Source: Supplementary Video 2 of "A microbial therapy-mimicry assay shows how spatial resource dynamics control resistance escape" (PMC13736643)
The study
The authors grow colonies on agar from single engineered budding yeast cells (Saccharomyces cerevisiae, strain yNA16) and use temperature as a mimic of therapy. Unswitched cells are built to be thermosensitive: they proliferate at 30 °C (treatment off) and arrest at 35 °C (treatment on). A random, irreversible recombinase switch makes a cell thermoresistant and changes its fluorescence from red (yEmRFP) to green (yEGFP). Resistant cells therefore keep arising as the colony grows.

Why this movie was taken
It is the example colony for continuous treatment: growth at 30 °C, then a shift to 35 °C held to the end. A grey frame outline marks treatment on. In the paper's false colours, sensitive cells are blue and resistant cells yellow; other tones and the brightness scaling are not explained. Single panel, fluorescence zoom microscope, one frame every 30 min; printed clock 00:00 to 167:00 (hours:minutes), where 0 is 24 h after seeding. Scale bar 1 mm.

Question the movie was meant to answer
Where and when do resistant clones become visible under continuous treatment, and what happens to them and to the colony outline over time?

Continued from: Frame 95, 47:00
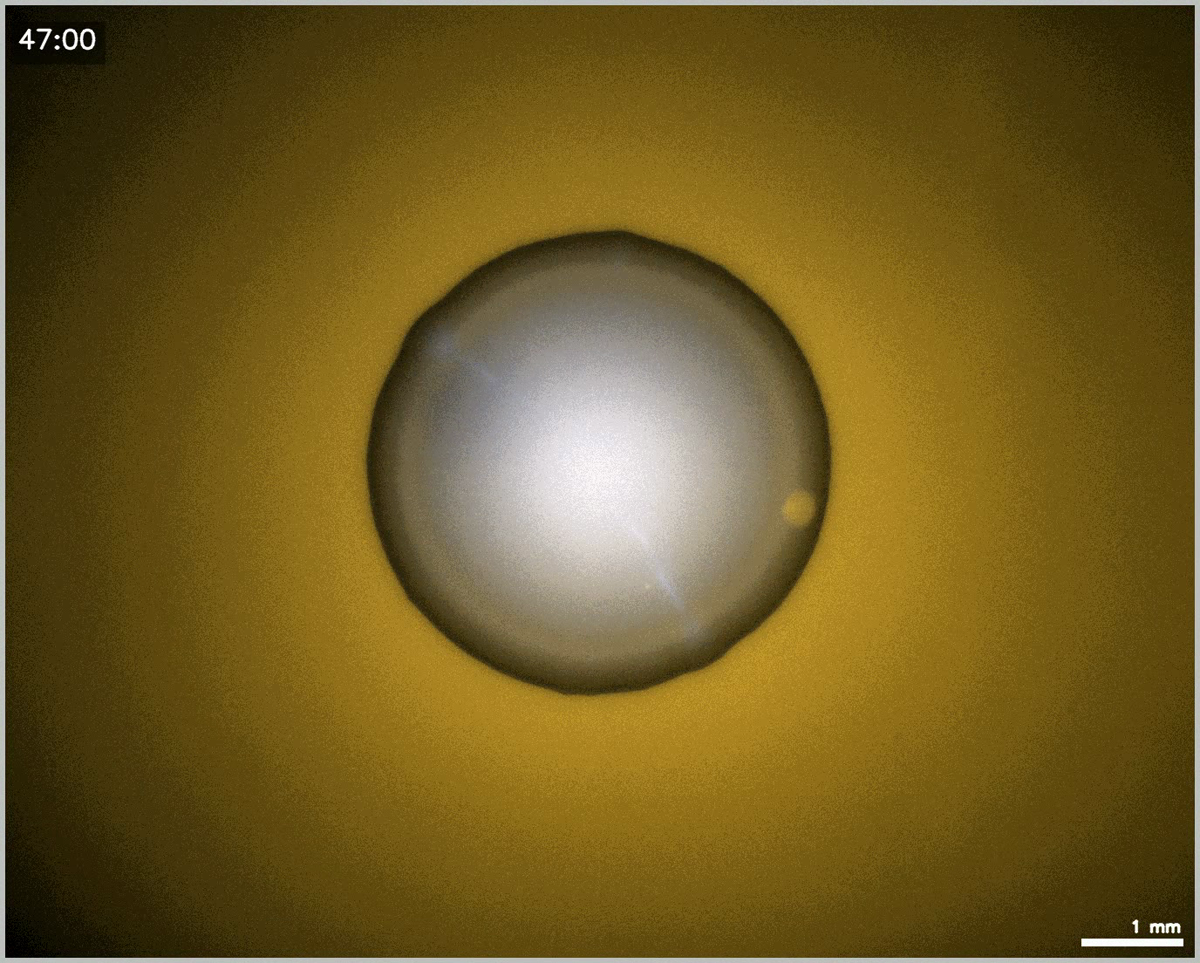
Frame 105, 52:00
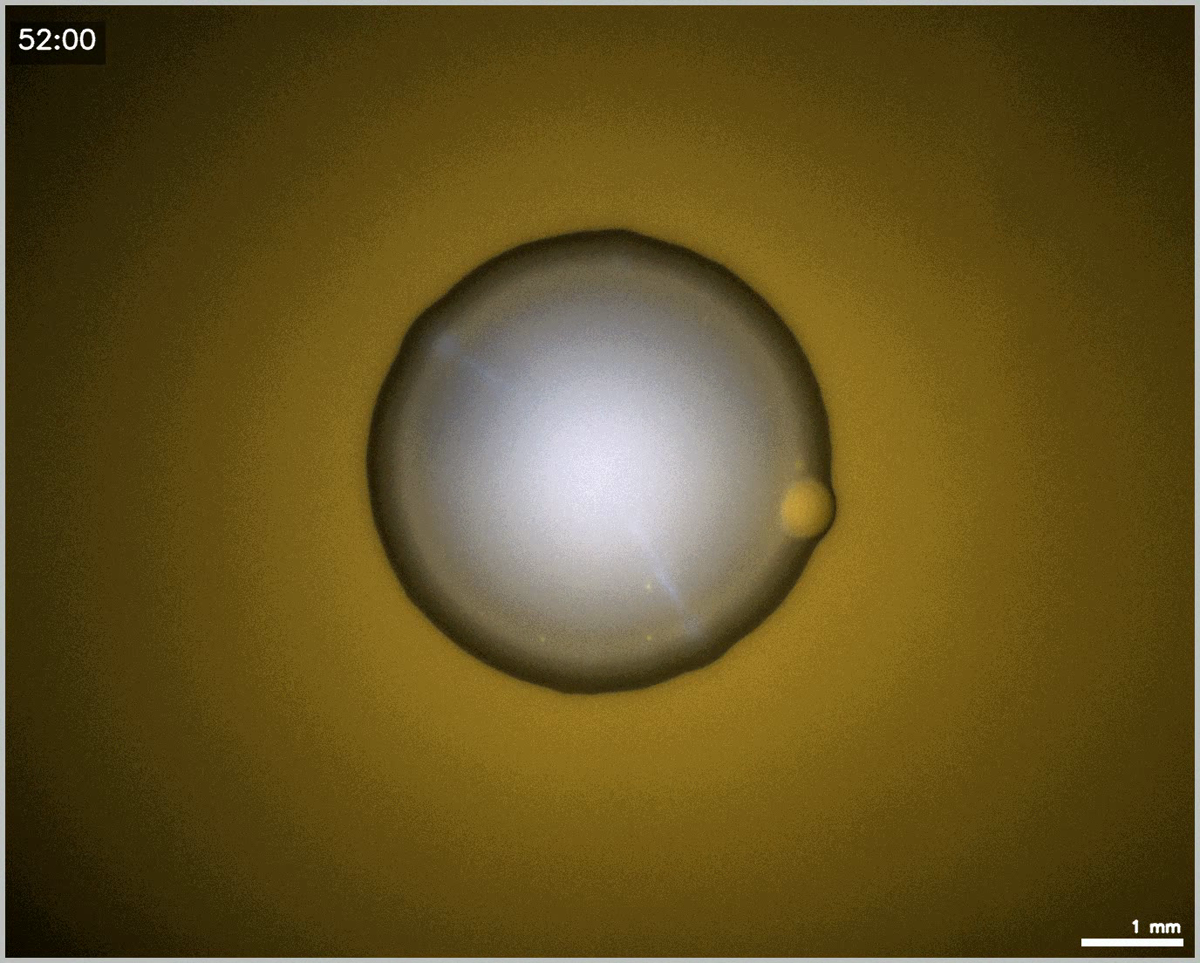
The first resistant clone has now reached the colony edge and is pushing it outward, while the arrested sensitive rim elsewhere stays still. The clone widens from about 0.3 to 0.5 mm and reaches the margin at about 49:30 to 50:00. A bulge is clear by 51:00 and stands roughly 0.1 mm proud by 52:00. Its inward side hardly moves, so growth has become lopsided. Cells facing open agar probably have fresher nutrients and fewer neighbours to displace, so the arrested strip delayed the clone without containing it.

Other resistant lineages seem to be surfacing. The speck beside the streak strengthens, and new ones appear from about 50:30: two further inside the rim, then a faint one next to the large clone. They stand out even as the surrounding resistant-channel glow drops at 52:00, so scaling is an unlikely cause, and debris now looks less likely for the first speck. They probably descend from separate switches, delayed by later origin, deeper burial or poorer nutrients, which the movie cannot separate.

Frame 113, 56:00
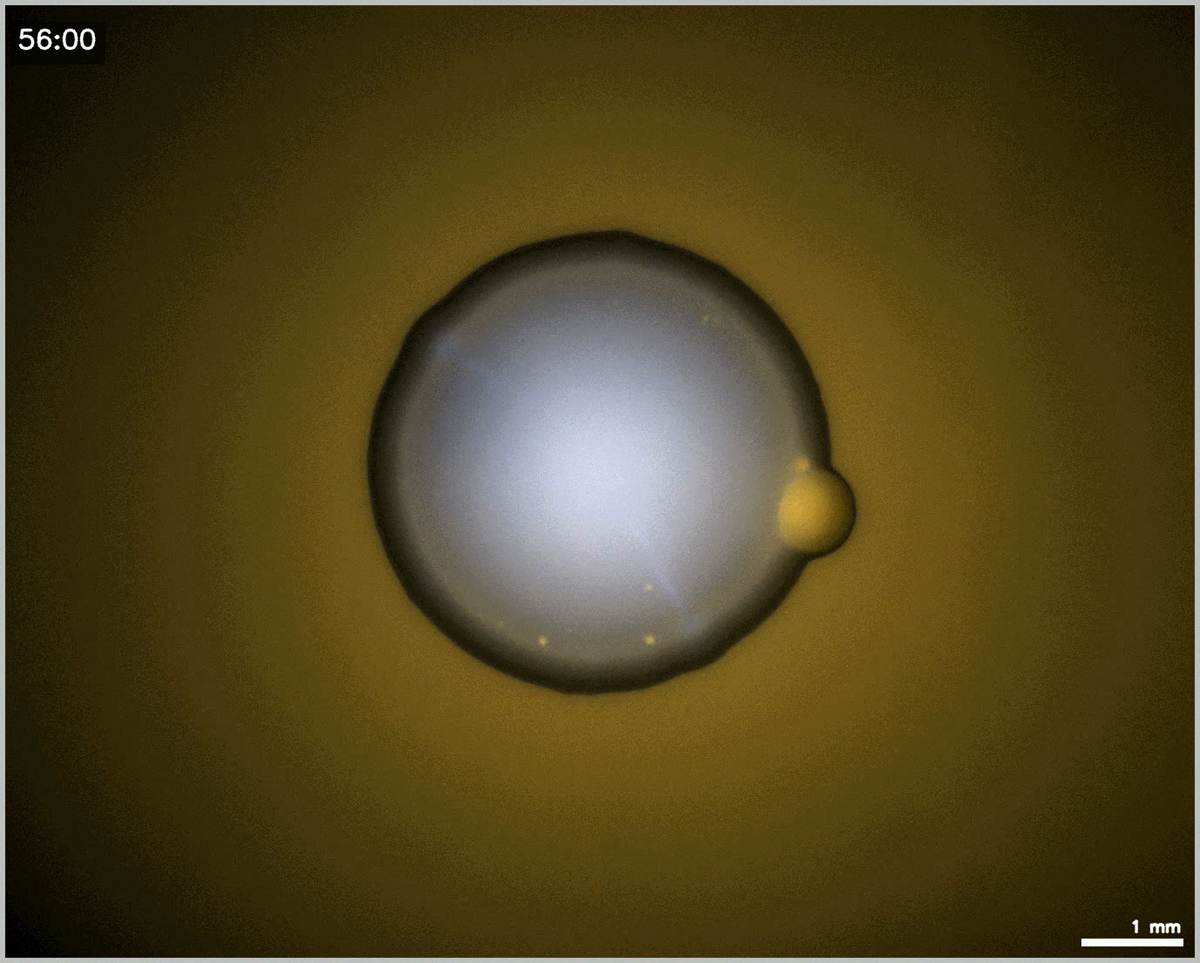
The large resistant clone is now spreading over open agar as an expanding lobe, while the rest of the colony stays arrested at about 4.5 mm across. Its outer front advances about 0.2 mm in 4 h, roughly 50 µm per hour. That is about two and a half times its earlier pace per edge when enclosed, and approaches the 70 µm per hour of untreated growth. The clone also widens along the rim, from about 0.6 to 0.9 mm, while its inward side does not move. This supports release from crowding, with better access to nutrients, as the cause of faster growth.

More resistant lineages are surfacing, mostly in a ring just inside the rim. The two outer specks and the one beside the large clone strengthen, and faint new ones appear elsewhere in the ring by 56:00, even as background glow falls. The speck beside the streak, deeper inside, gains little although it was seen earlier, so position probably matters more than age of appearance. The small neighbour now abuts the large clone, which may soon cut it off from the edge.

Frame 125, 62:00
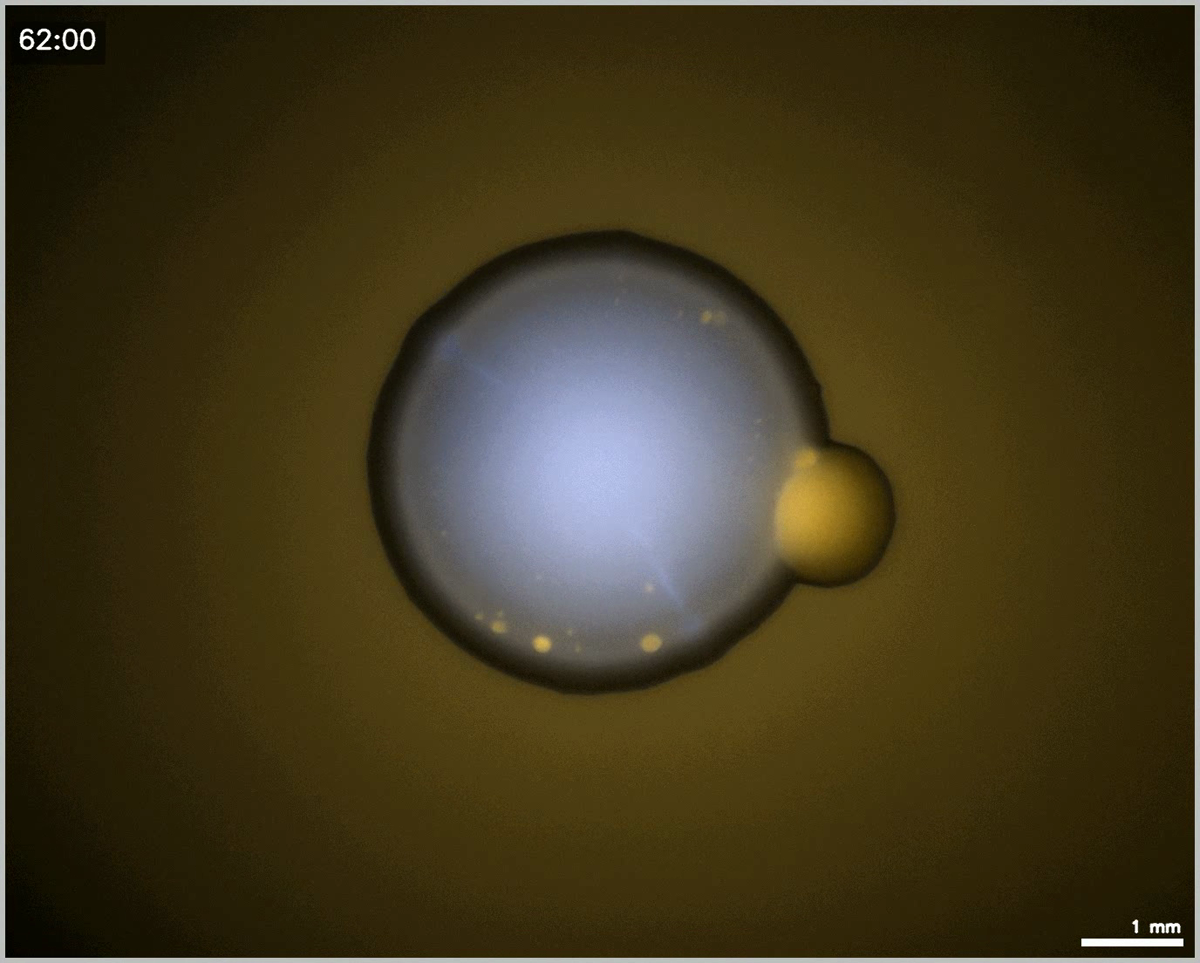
The large resistant clone now expands almost like an unconfined colony, while the arrested sensitive population still holds its outline near 4.5 mm. The lobe's outer front advances steadily by about 0.38 mm in 6 h, or 60 to 65 µm per hour, close to the untreated pace. The lobe also widens from about 0.9 to 1.4 mm, fanning past the sensitive rim, yet its inward boundary barely moves. Resistant cells at the front probably gain from open space and fresh agar, so little slowing from heat is evident there.

The two largest enclosed clones roughly double in diameter, from about 0.1 to 0.2 mm, without bulging the rim. More small specks emerge, mainly in clusters just inside the edge, standing out as background glow falls, which may also help reveal them. The deeper speck by the streak still hardly grows. The large clone's neighbour has lengthened, but the lobe now curves around its outer side, so that lineage is largely cut off from open agar.

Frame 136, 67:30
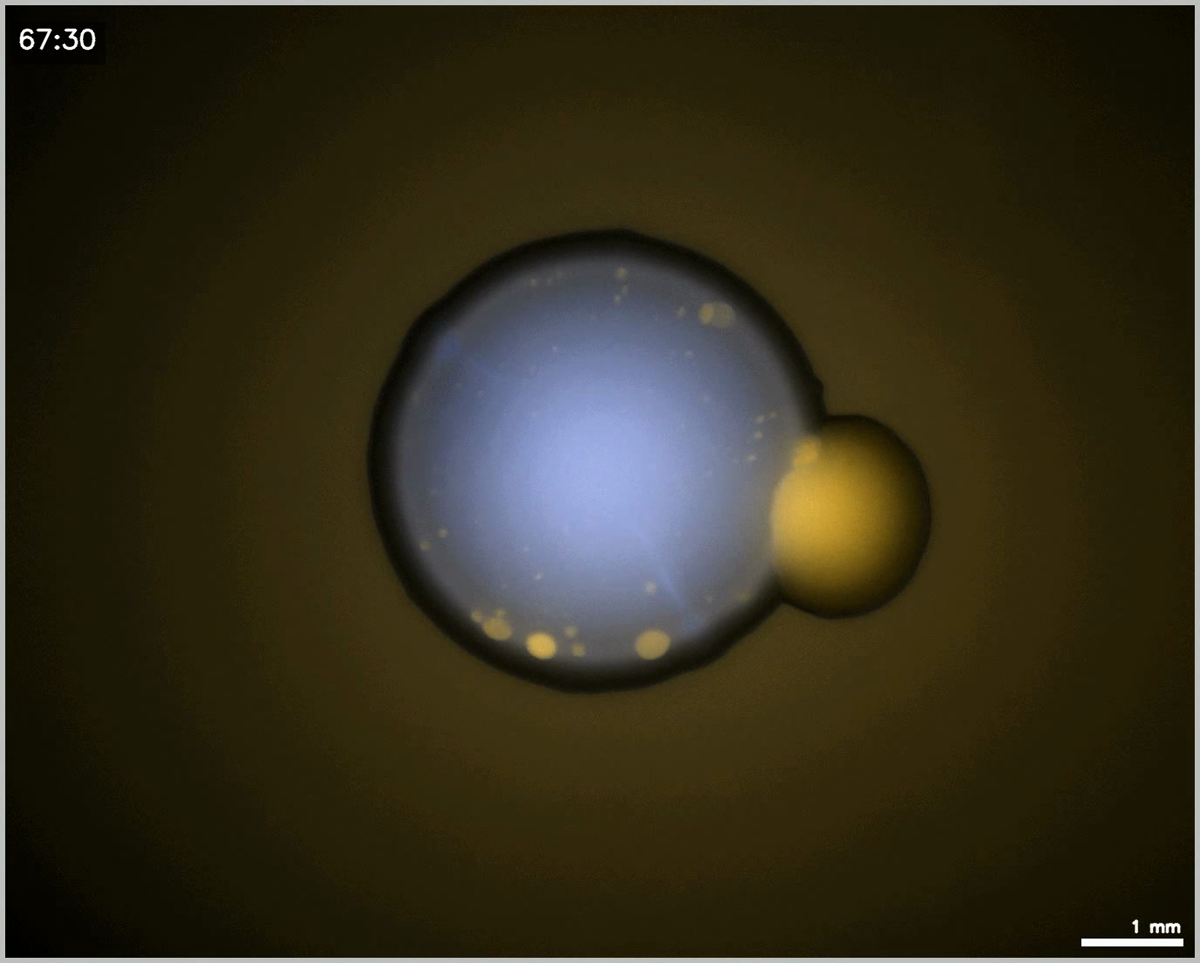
The large resistant clone keeps fanning across open agar at a nearly constant rate, while enclosed resistant lineages grow more slowly inside the arrested colony. Its outer front gains about 0.35 mm in 5.5 h, again near 65 µm per hour, and the lobe widens from about 1.4 to 2.0 mm. Its inward boundary shifts by only about 0.05 mm, so nearly all its gain is in free territory. The adjacent clone enlarges little and is now largely wrapped by the lobe's flank, fitting loss of access to fresh agar.

The largest enclosed clones widen from about 0.2 to 0.3 mm, yet the sensitive rim stays at about 4.5 mm and does not bulge. The upper-right pair has spread into touching patches, one fainter, perhaps because more sensitive cells cover it. Many additional specks emerge, mainly in the ring but some deeper, helped partly by falling background. They are probably separate switches. The deeper speck by the streak still lags, supporting position as a constraint.

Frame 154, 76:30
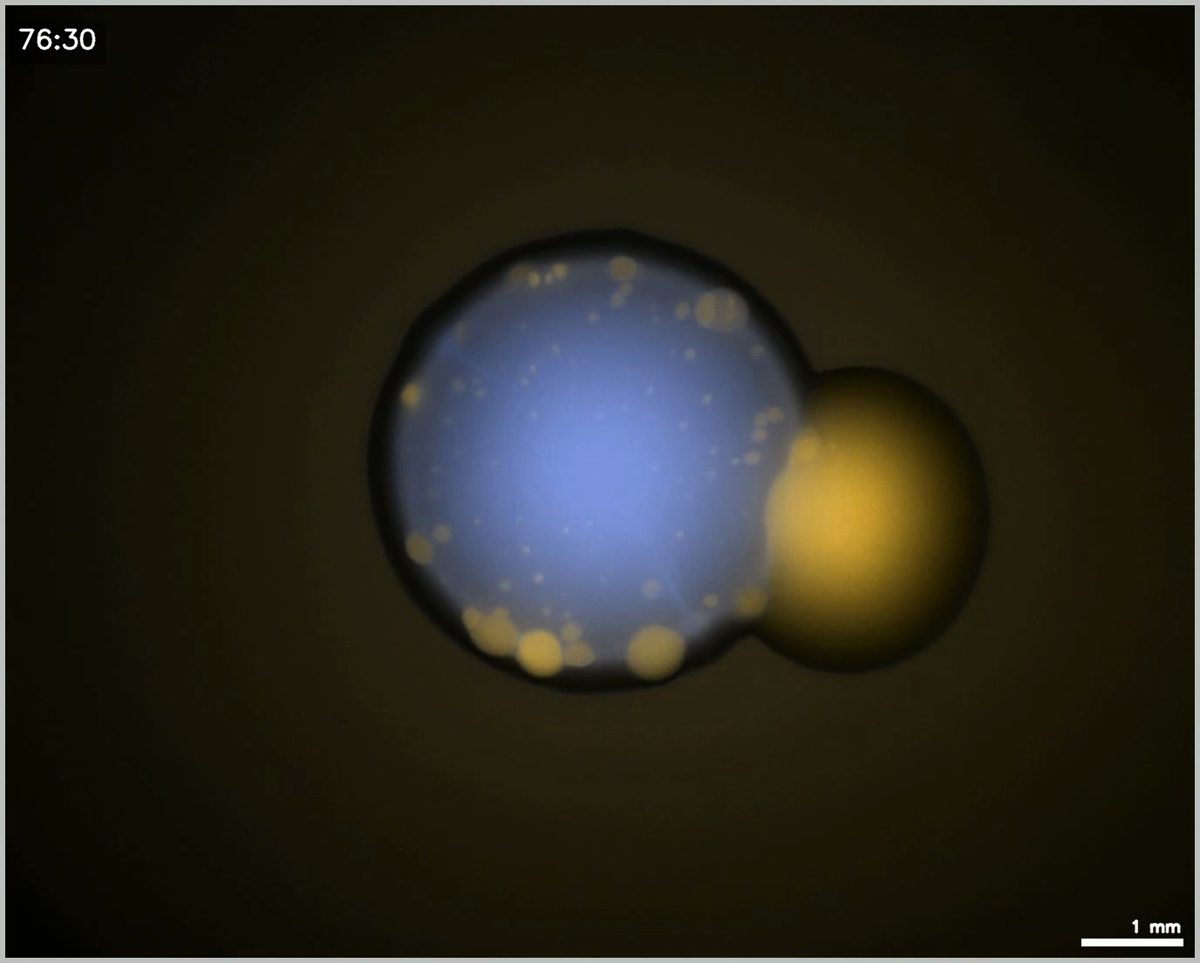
The arrested colony now shows how strongly space sets a resistant clone's success. The large lobe's front advances about 0.55 mm in 9 h, still about 60 µm per hour, and the lobe widens from about 2.0 to 3.0 mm, while its inward boundary shifts by less than 0.1 mm. Its flanks spread over neighbouring rim, covering a small bump on one side and closing off a newly visible clone on the other before that clone reaches open agar.

The largest enclosed clone grows from about 0.3 to nearly 0.6 mm, roughly 30 µm per hour in diameter, somewhat below the 40 or so of the first clone before its escape. The first clone's lead therefore probably reflects mainly an earlier start and escape, with at most a modest difference in growth. The clones on the side nearest the lower rim now approach the margin and some merge, but none clearly bulges; the sensitive outline stays near 4.5 mm. Additional rim clones emerge and enlarge. Many small interior specks also surface, and with the one by the streak they remain small, probably from poorer nutrients or tighter crowding.

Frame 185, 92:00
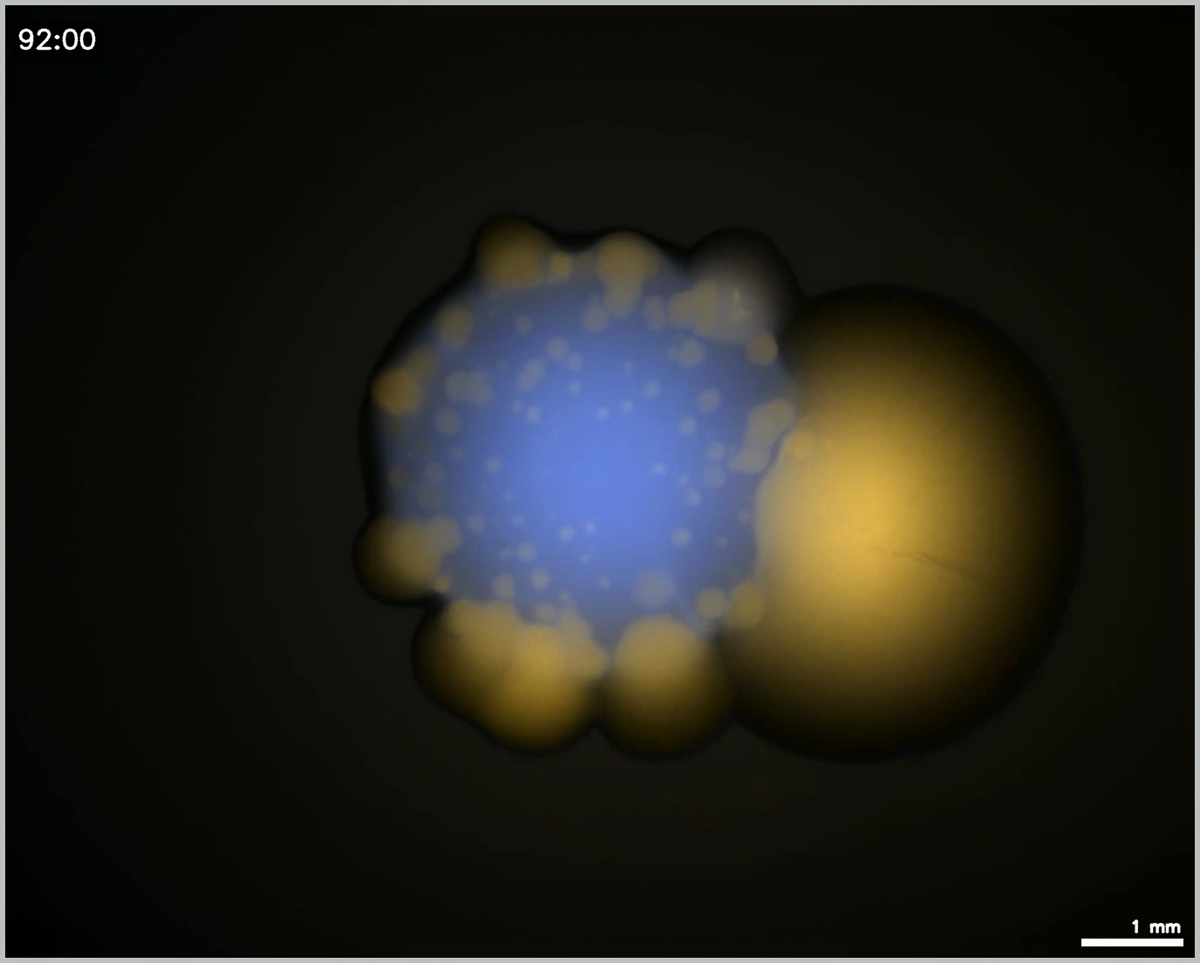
Resistant clones all around the rim are now escaping, so the round colony is becoming a cluster of lobes on an arrested sensitive core. Clones nearest the lower rim bulge by about 81:00. The pale upper-right clone follows by 84:00, then the upper-left and lower-left ones by about 87:00. The lower lobes stand about 0.6 mm proud by 92:00, while sensitive rim between clones hardly moves. This supports resistant division, not renewed sensitive growth, as the driver.

The first lobe still advances near 60 µm per hour and is now about 4.7 mm wide, but its flanks abut later lobes, which probably limit one another sideways. Inside the core, roughly fifty or more separate clones are now visible, absent only from the very centre. Most are about 0.1 to 0.2 mm wide, though one by the streak reaches about 0.35 mm, so confinement slows growth without stopping it.

The upper-right lobe stays pale even over open agar, so overlying sensitive cells now seem an insufficient explanation; weaker yEGFP or retained yEmRFP is possible, perhaps from an atypical switch or a heat-resistant mutation.

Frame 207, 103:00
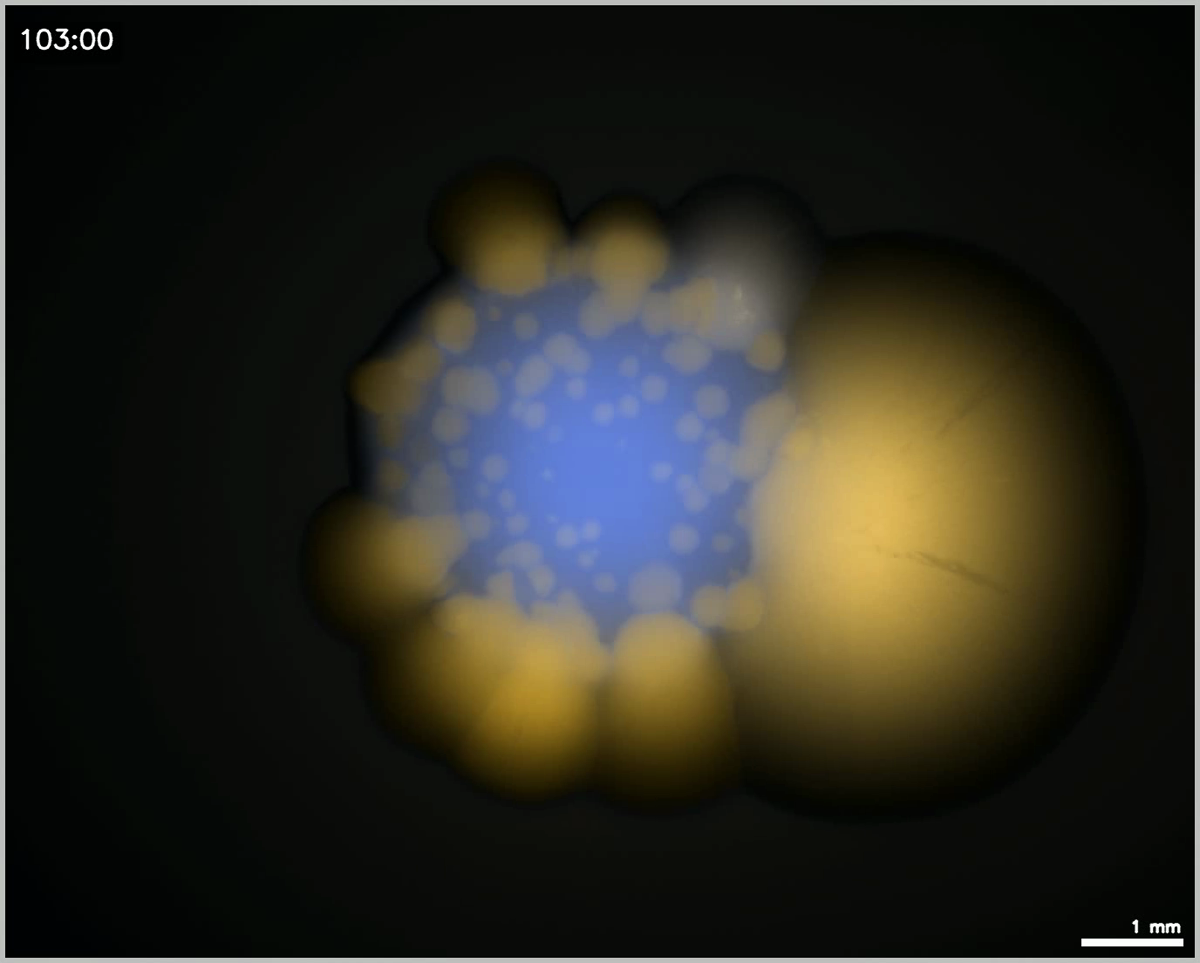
Resistant lineages now compete mainly with one another for open agar, while sensitive cells remain a largely static core. The first lobe's front gains about 0.6 mm in 11 h, just under 60 µm per hour, and widens from about 4.7 to 5.8 mm. Other established lobes advance about 0.45 to 0.55 mm, and the top-middle clone newly protrudes between two neighbours. The lower lobe beside the first keeps nearly constant width while lengthening outward along a straight shared border, showing lateral confinement. The slightly slower small fronts may share local nutrients.

Interior clones now visibly enlarge, many from about 0.1 to 0.15–0.2 mm, with the smallest mostly nearest the centre, so confinement still slows rather than stops them. The rim on the far side creeps out by about 0.1 mm, probably pushed by ring clones behind it.

The pale lobe gains about 0.5 mm without changing tone, so its unusual reporter state appears heritable and compatible with growth in heat, though its cause remains unknown.

